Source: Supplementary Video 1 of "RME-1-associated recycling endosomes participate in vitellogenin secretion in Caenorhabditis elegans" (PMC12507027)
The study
Vitellogenins are yolk lipoprotein precursors made in the worm intestine, released into the body cavity (pseudocoelom) and taken up by oocytes. The authors knock down trafficking genes by RNAi and use light and electron microscopy to ask how vitellogenins leave the intestine.

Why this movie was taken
It belongs to the part on rme-1, a regulator of recycling endosomes. Earlier work showed that its loss gives enlarged recycling endosomes that look like vacuoles. The movie is most likely of a live adult C. elegans carrying VIT-2::GFP (green, tagged at its own gene) and depleted of RME-1; the file does not say whether by RNAi or mutation. Grey is probably transmitted light. Blue is probably gut granule autofluorescence; gut granules can also glow green. Single panel. Scale bar 20 µm. A clock in seconds is printed on the last frame (81 s) but not on the first; the frame interval is not stated. The red arrow was added by the authors.

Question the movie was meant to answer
How do VIT-2::GFP-labelled structures in the intestine behave over time when RME-1 is depleted?

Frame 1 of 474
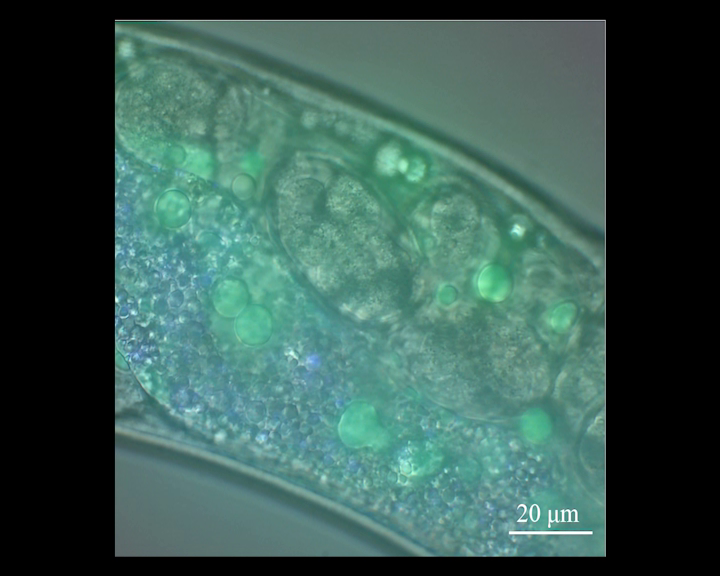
The worm's intestine makes yolk for its germline. Its large epithelial cells synthesize vitellogenins and release them from their basal side into the pseudocoelom, and oocytes then take them up through the receptor RME-2. RME-1 normally helps return endocytosed membrane from recycling endosomes to the cell surface. In earlier work its loss swelled intestinal recycling endosomes into vacuoles and slowed yolk uptake by oocytes. The movie asks whether VIT-2 occupies such swollen compartments and what becomes of them.

The intestine here is packed with small granules, some with the autofluorescence expected of gut granules. Among them sit smooth, round VIT-2::GFP bodies up to about 9 µm across, far larger than ordinary trafficking vesicles. Two press together without having merged, and another has an irregular outline, which could mean fusion, deformation or overlap. Their even filling suggests stored soluble yolk protein, probably in enlarged endosomes, although no membrane marker confirms this.

Beside the gut, what appear to be embryos in the uterus carry little VIT-2::GFP, consistent with poor oocyte uptake. VIT-2::GFP also fills spaces and globules around them, so some has probably left the intestine. A single frame cannot show whether the intestinal bodies are growing, fusing or releasing their contents.

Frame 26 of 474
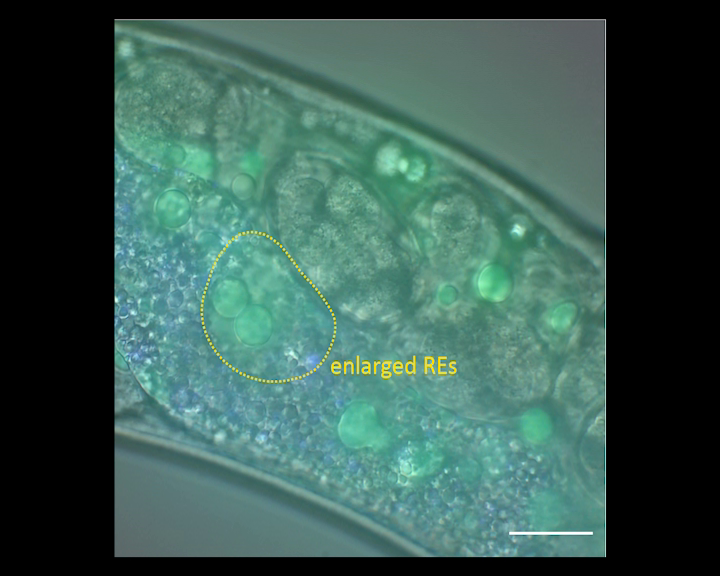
The intestine did not visibly change: the two touching VIT-2::GFP bodies keep their size and separate outlines, and the irregular body beside them keeps its bulge. This stretch may simply be a held image for labelling, so their stillness does not yet show that the compartments are stable.

The authors now identify the pair and the hazier VIT-2::GFP around it as enlarged recycling endosomes, which supports the earlier guess, although still without a membrane marker in view. In other work, RME-1, an EHD-family ATPase, helps carriers leave recycling endosomes. Without it, membrane and fluid probably keep arriving faster than they depart, and the compartment rounds up into a vacuole. How VIT-2 gets in remains open. It could pass through on its way out, or be taken back from the pseudocoelom, since *rme-1* mutant intestines are known to accumulate endocytosed body-cavity fluid in such vacuoles.

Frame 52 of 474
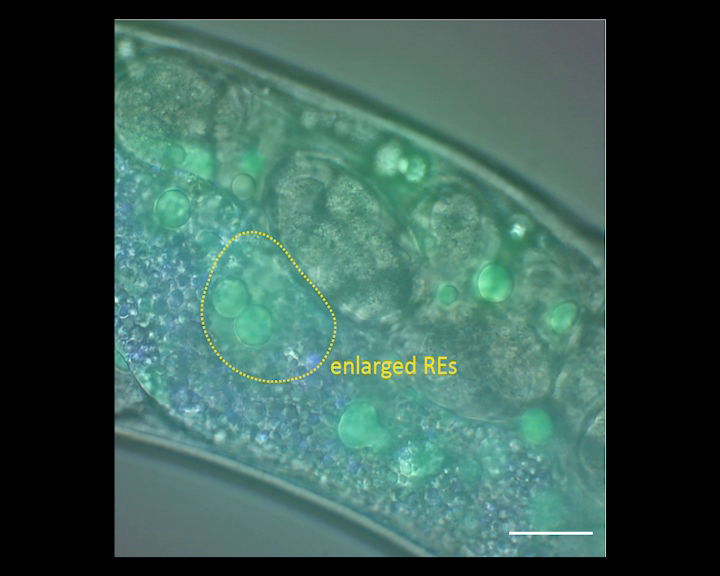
The intestine and its VIT-2::GFP compartments did not visibly change. The two touching bodies remain separate, and the irregular one keeps its bulge. The small gut granules and the body wall are just as still. In a living intestine, some granule jitter or slight body movement would be expected, so this is most likely still a held image. It therefore says nothing yet about whether the enlarged endosomes are stable, or whether the touching pair resists fusion.

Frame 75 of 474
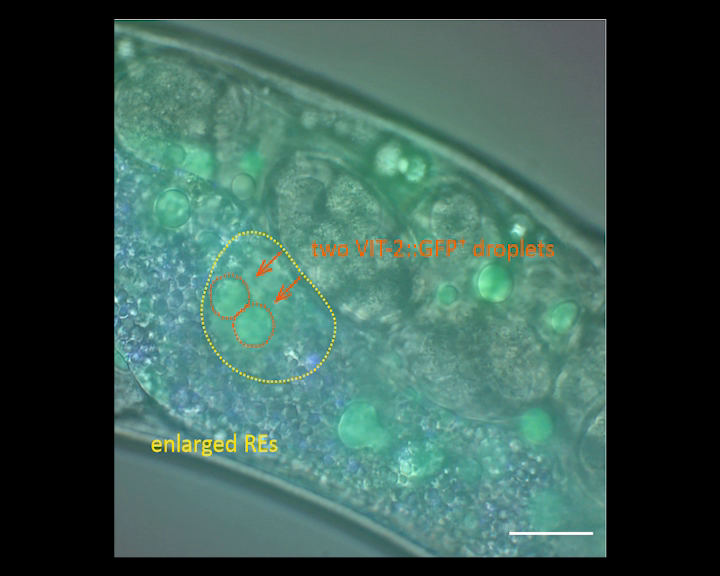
The intestine did not visibly change, and the small gut granules are still motionless, so this is most likely still the held image. The authors' new labels do correct my earlier reading: they call the touching pair two VIT-2::GFP droplets inside an enlarged recycling endosome region, rather than the endosomes themselves.

That makes the vacuole enormous, about 30 µm or more across, with each droplet 9 to 10 µm. The outlined region is smoother and has far fewer gut granules than the cytoplasm around it, as expected if a fluid-filled lumen excludes organelles. Its faint VIT-2::GFP haze could be dilute yolk protein or out-of-focus light. The droplets are probably concentrated yolk lipoprotein that has separated from that fluid, but they could also be membrane-bound bodies within the lumen or cytoplasmic bodies overlapping it. Once live frames begin, free drifting would favour a fluid lumen, and merging would favour liquid droplets.

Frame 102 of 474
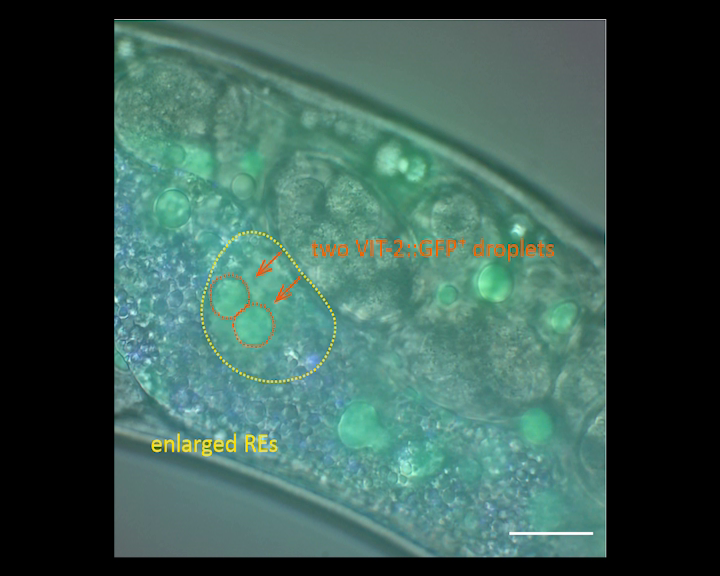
The intestine did not visibly change: the two VIT-2::GFP droplets still touch without merging inside the outlined enlarged endosome, and the irregular VIT-2::GFP body outside it keeps its bulge. The gut granules, the uterine contents and the yolk globules around the embryos are equally motionless, so this is most likely still the held, labelled image. The droplets' persistence as a pair therefore cannot yet be read as resistance to fusion, nor the endosome's unchanged outline as a balance between membrane arriving and leaving.

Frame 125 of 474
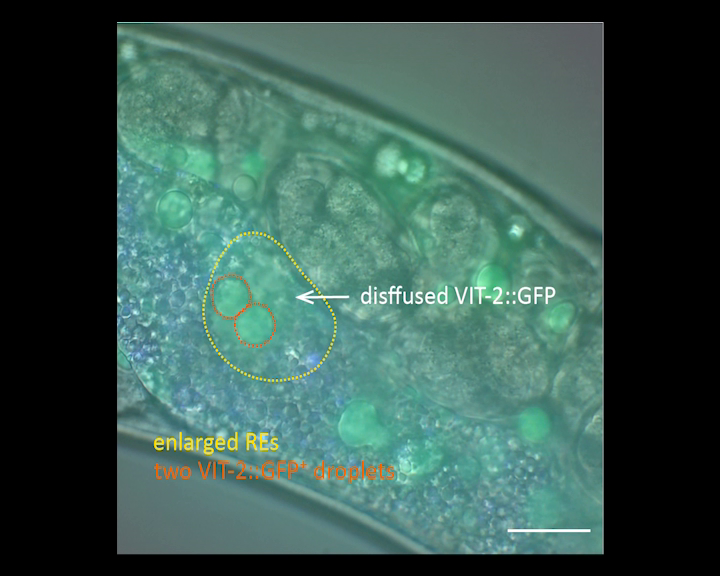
The intestine did not visibly change. The two VIT-2::GFP droplets and the gut granules around the enlarged endosome keep their arrangement, so this is most likely still the held image.

The authors now label the haze around the droplets as diffuse VIT-2::GFP. That favours dilute yolk protein in the endosome's lumen over the out-of-focus light I also considered, although a widefield image cannot fully exclude blur from above or below. On their reading, one compartment holds VIT-2 in two states: concentrated in droplets and dispersed in the surrounding fluid. The dispersed pool could be protein that has not yet condensed, protein dissolving from the droplets, or yolk taken back with body-cavity fluid. In live frames, shrinking droplets with a brightening haze would favour dissolution, and growing droplets with a fading haze would favour condensation. A still image cannot separate them.

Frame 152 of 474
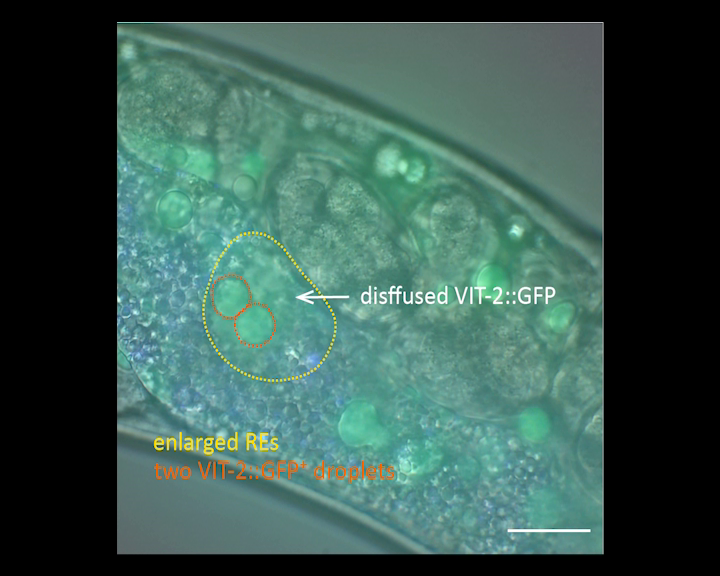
The intestine did not visibly change: the two VIT-2::GFP droplets, the diffuse VIT-2::GFP around them and the neighbouring gut granules all keep their positions and brightness. The uterine contents and the yolk globules beside the embryos are just as still, so this is most likely still the held, labelled image. The steady contrast between the droplets and the diffuse pool therefore does not show that the two are in balance, and it favours neither dissolution nor condensation of yolk protein inside the enlarged endosome.

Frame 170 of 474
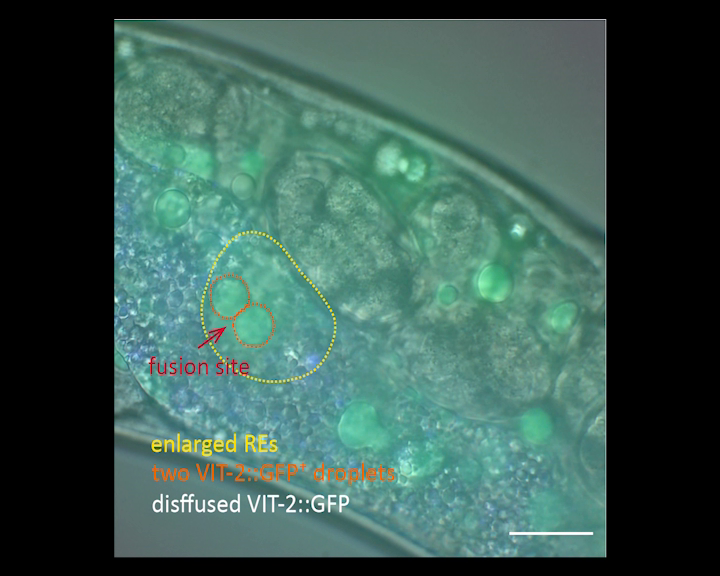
The intestine did not visibly change: the two VIT-2::GFP droplets still touch with separate outlines, and the granules around the enlarged endosome keep their arrangement, so this is most likely still the held image. The globule now visible among the embryos was only hidden by a label.

The authors now mark the contact between the droplets as a fusion site, which announces a merger that has not yet happened in these frames. If the droplets are bare liquid condensates of yolk lipoprotein, surface tension should widen a neck between them and pull them into one sphere. With volume conserved, two 9 to 10 µm droplets would make one of about 12 µm. If each has its own membrane, the bilayers must fuse first, so they could touch for a long time and then join abruptly, perhaps leaving excess membrane. A viscous or gel-like interior would round up slowly. The speed and final shape may help separate these possibilities, though VIT-2::GFP alone cannot reveal a membrane.

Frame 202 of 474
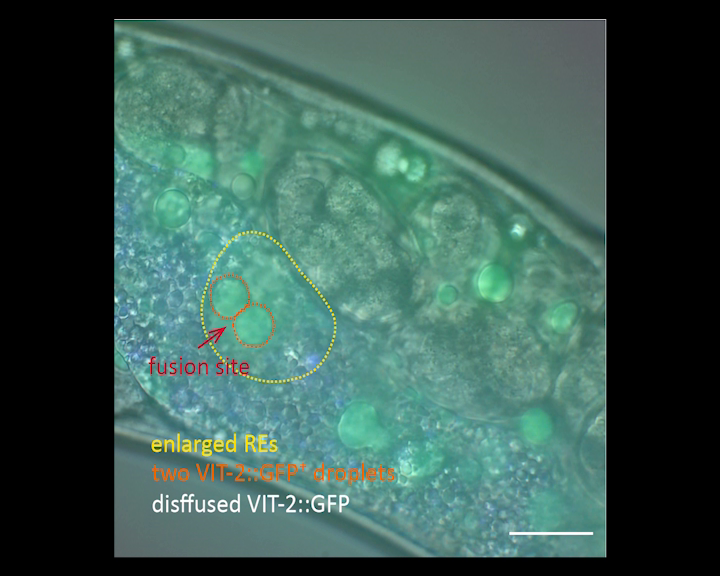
The intestine did not visibly change. The two VIT-2::GFP droplets still meet at the marked contact without joining, and the diffuse VIT-2::GFP around them is no brighter or dimmer. The gut granules, the embryos and the yolk globules beside them are equally motionless, so this is most likely still the held, labelled image. The unmerged pair therefore does not yet show that a membrane or a stiff interior is delaying fusion, and no waiting time before the announced merger can be counted from these frames. The drawn outlines also cover the droplet edges where they touch, so a thin neck of yolk protein already linking the two could not be ruled out here.

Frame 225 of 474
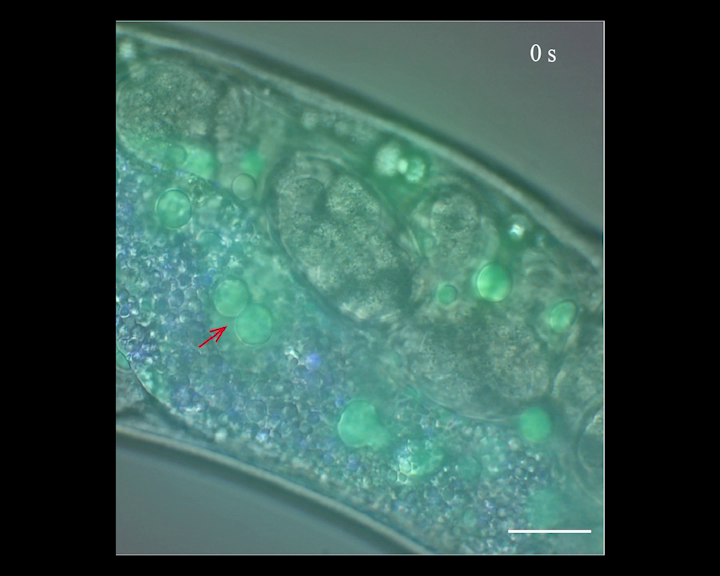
The intestine did not visibly change, but the clock now reads 0 s, so the earlier frames were almost certainly a held starting image and the wait for fusion can be timed from here.

With the drawn outlines gone, the two VIT-2::GFP droplets meet at a tight contact, and a boundary still runs between them. A broad neck of shared yolk protein is therefore unlikely, though a very narrow one, or slight overlap in depth, remains possible. Each droplet has a crisp rim in transmitted light. That shows a sharp step in refractive index against the diffuse VIT-2::GFP around it, as expected for concentrated lipoprotein, but a bare liquid surface and a membrane would both give such a rim.

The enlarged endosome itself shows no comparably sharp edge, and some granules appear within the area the authors outlined. Its limiting membrane may lie out of focus, so its size and the droplets' place inside its lumen still rest mainly on the authors' labels.

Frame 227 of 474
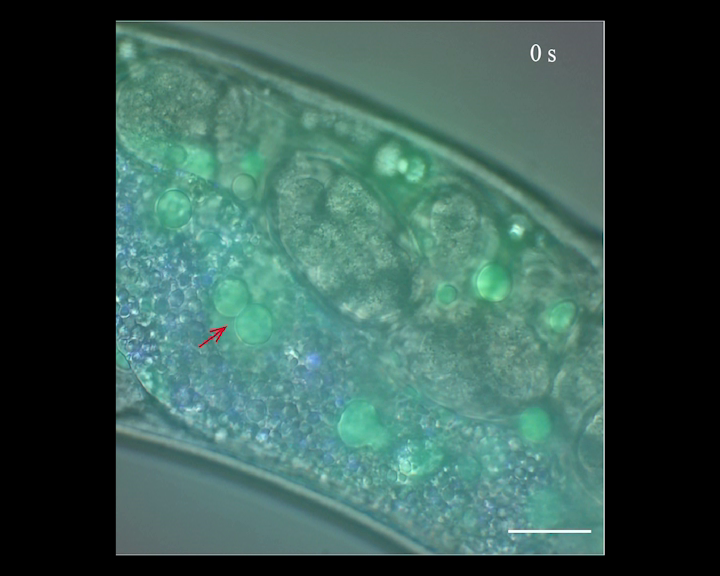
The intestine did not visibly change. The two VIT-2::GFP droplets still meet at a tight contact with a boundary between them, and the diffuse VIT-2::GFP, the gut granules and the yolk globules beside the embryos stay where they were. The clock still reads 0 s, so little or no biological time has passed, and these frames most likely repeat the same starting image. The intact boundary therefore adds nothing yet about whether a membrane, a stiff interior or a thin film of trapped lumenal fluid keeps the droplets apart. The wait for fusion can be measured only once the clock advances.

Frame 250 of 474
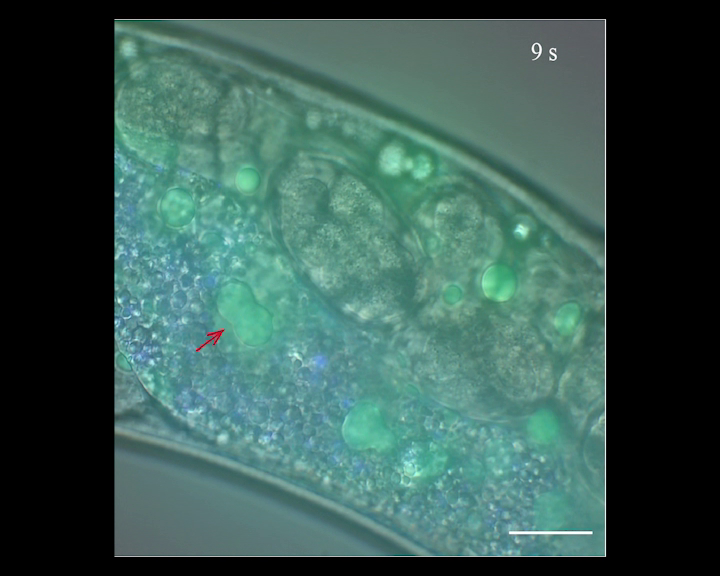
The two VIT-2::GFP droplets have fused. By 9 s the boundary between them is gone, and one continuous outline encloses a peanut-shaped body with a waist 7 to 8 µm wide. The joined body is still almost as long as the original pair, so it has only begun to round up. A neck this broad forming within 9 s means that the yolk inside can flow and is not a rigid gel. Surface tension is probably driving the merger against a viscous interior, although two membrane-bound droplets could also do this once their bilayers had fused. The surrounding VIT-2::GFP haze does not brighten, so there is no sign of a large release of yolk.

Outside the intestine, a VIT-2::GFP globule about 6 µm wide beside the embryos has shifted, and another nearby has left view. At 0 s the fluorescence and outline of each lay about 6 µm apart, probably because they moved between exposures. That suggests mobile yolk, either in the pseudocoelom or in the uterine lumen, where older adults are also known to gather yolk [PMC8492707].

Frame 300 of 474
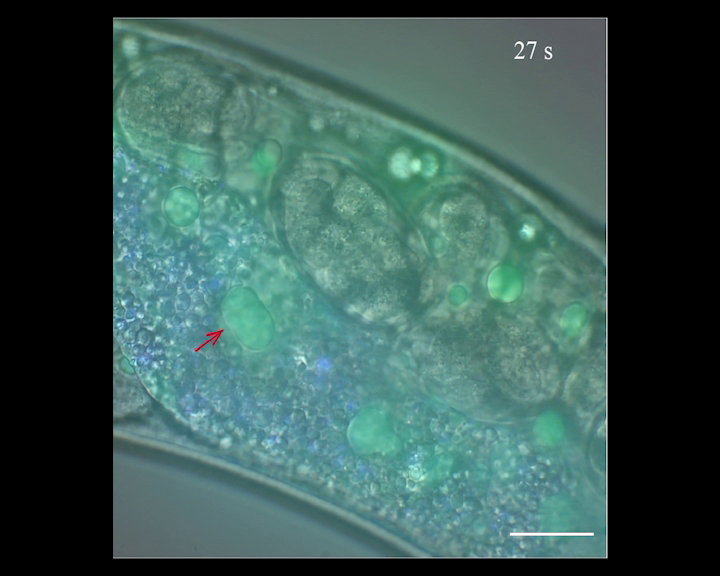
The merged VIT-2::GFP droplet is relaxing toward a sphere, and the yolk inside flows as a viscous liquid. The waist fills steadily, already shallower by 18 s. By 27 s the body is a smooth oval about 16 by 10 µm with only a slight dent at the old junction. Surface tension probably drives this, with flow slowing as curvature evens out. Tens of seconds is far slower than a watery droplet of this size would need, so the contents or surface must resist. An enclosing membrane with excess area could also slow rounding, so this does not settle whether the droplets are bare. The surrounding haze stays similar, again without a sign of large release.

Outside the intestine, a VIT-2::GFP globule moves about 8 µm into the gap between two embryos. Its outline leads its fluorescence along that path, so the fluorescence was probably recorded first. On that order, the offset at 0 s ran the other way, away from the gap, and the globule has reversed direction. Fluid pushed to and fro, in the pseudocoelom or the uterine lumen, probably carries it, since its neighbours barely move.

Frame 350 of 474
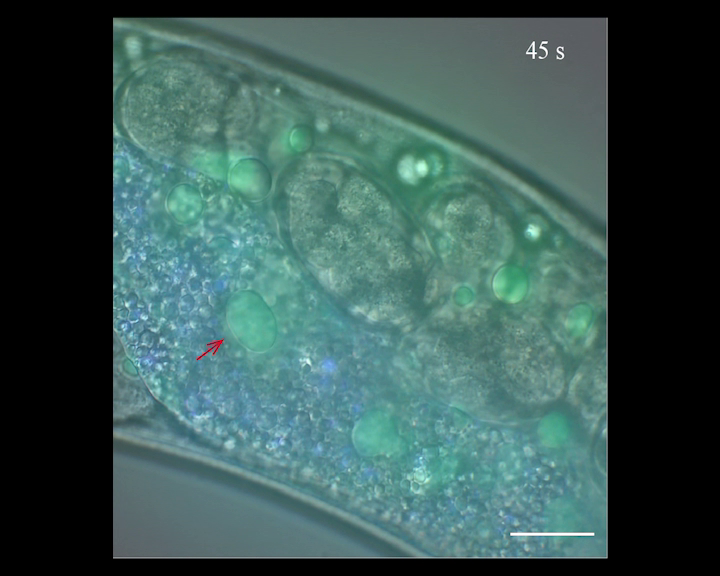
The merged VIT-2::GFP droplet keeps relaxing, but more slowly: the last dent fades by about 36 s, leaving at 45 s a smooth oval roughly 15 by 11 µm. This slowing fits a viscous liquid, because surface tension drives less flow as differences in curvature shrink. If its hidden depth matches its width, the oval holds about the volume of the original pair, so most of the yolk was probably retained. An enclosing membrane remains possible. The neighbouring irregular body keeps its bulge, so rounding is not general.

Outside the intestine, yolk travels much faster. The small VIT-2::GFP globule moves about 9 µm through the gap between embryos toward the body wall. A second, about 10 µm wide, slides out between the gut and an embryo, again with its outline leading its fluorescence. Their successive movement into the same gap supports fluid flow, perhaps driven by body or uterine muscle, rather than transport by cells. No release from the intestine is visible.

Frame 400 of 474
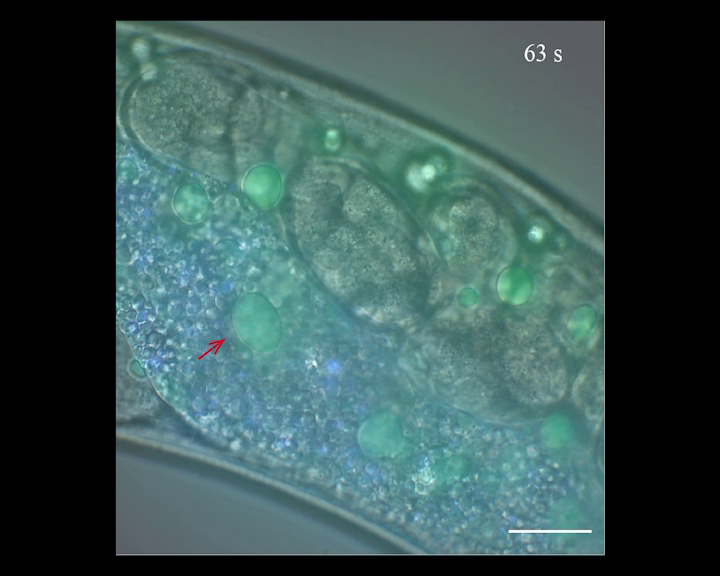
The merged VIT-2::GFP droplet is still rounding up, but only slowly: from 45 to 63 s it changes from about 15.5 by 10.5 µm to about 15 by 11 µm, and its length falls from about 1.4 to 1.35 times its width. Its volume is unchanged within measurement error. The droplet and the nearby haze dim together, as bleaching would make them, so the yolk still appears to be held inside. This long tail to a merger whose neck opened within 9 s fits viscous relaxation, with surface tension driving less flow as the shape nears a sphere. A surrounding membrane or pressure from packed gut granules could also slow the rounding.

Outside the intestine, the large VIT-2::GFP globule has nearly stopped. By 54 s its fluorescence fills its outline, and it sits slightly flattened between gut and embryo, lodged at the entrance of the gap and probably too wide for it. The small one continues along the body wall, about 3 to 4 µm per step, probably leaving focus by 63 s. Local flow therefore persists, while the larger yolk globule stays trapped beside the embryo.

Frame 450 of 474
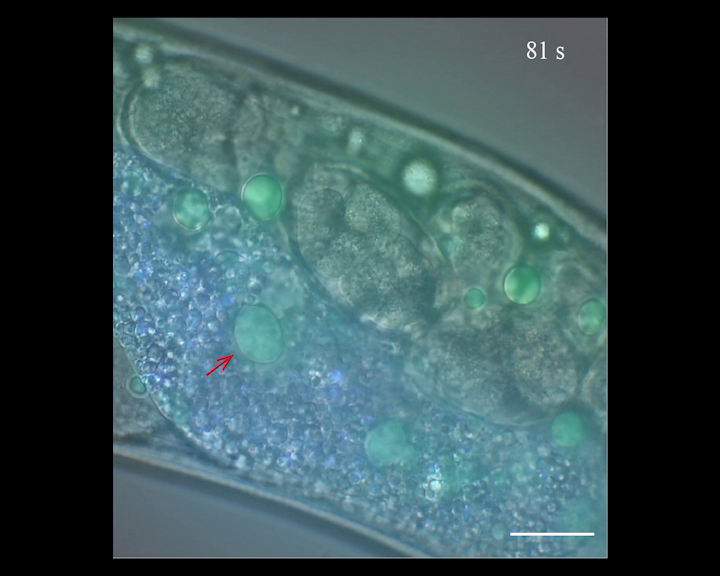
The merged VIT-2::GFP droplet is still creeping toward a sphere. Between 63 and 81 s it goes from about 15 by 11 µm to about 14 by 11 µm, and its length falls from about 1.35 to about 1.27 times its width. The change is small and close to measurement error, but it continues the trend from 45 s, with no clear plateau. Slow viscous relaxation driven by surface tension therefore remains enough to explain the shape, though a slack membrane, an elastic surface or packed organelles could also slow it. The droplet and haze have dimmed together by about a fifth to a quarter since 0 s, as have other VIT-2::GFP bodies, which suggests bleaching rather than loss of yolk. The movie shows fusion but not secretion. The nearby irregular body also keeps its bulge.

Outside the intestine, the large globule remains lodged between gut and embryo, while a small body near the body wall shifts about 5 µm by 81 s. In that last step the gut also slides 2 to 3 µm and the embryos somewhat less, so the worm itself is moving. A cluster of three rounded bodies near the body wall had been drawing together, one fading as it did so, and appears as a single round body by 72 s. This could be fusion, or overlap and a change of focus.

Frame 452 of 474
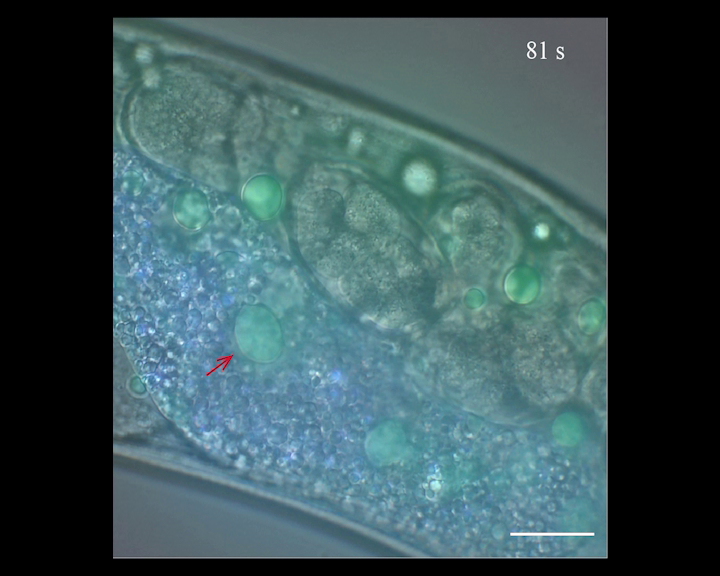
The intestine did not visibly change. The merged VIT-2::GFP droplet keeps its smooth oval outline, and the gut granules and the yolk globules beside the embryos are equally still. The clock still reads 81 s, so this is most likely the same image repeated, and it adds no further time to the droplet's rounding.

The droplet is therefore last seen still slightly longer than wide, and the movie does not show where its rounding would end. A simple viscous drop should go on to a sphere, whereas a slack membrane, an elastic surface or packed organelles could stop it as an oval. A longer recording, or a membrane marker, would be needed to tell them apart.

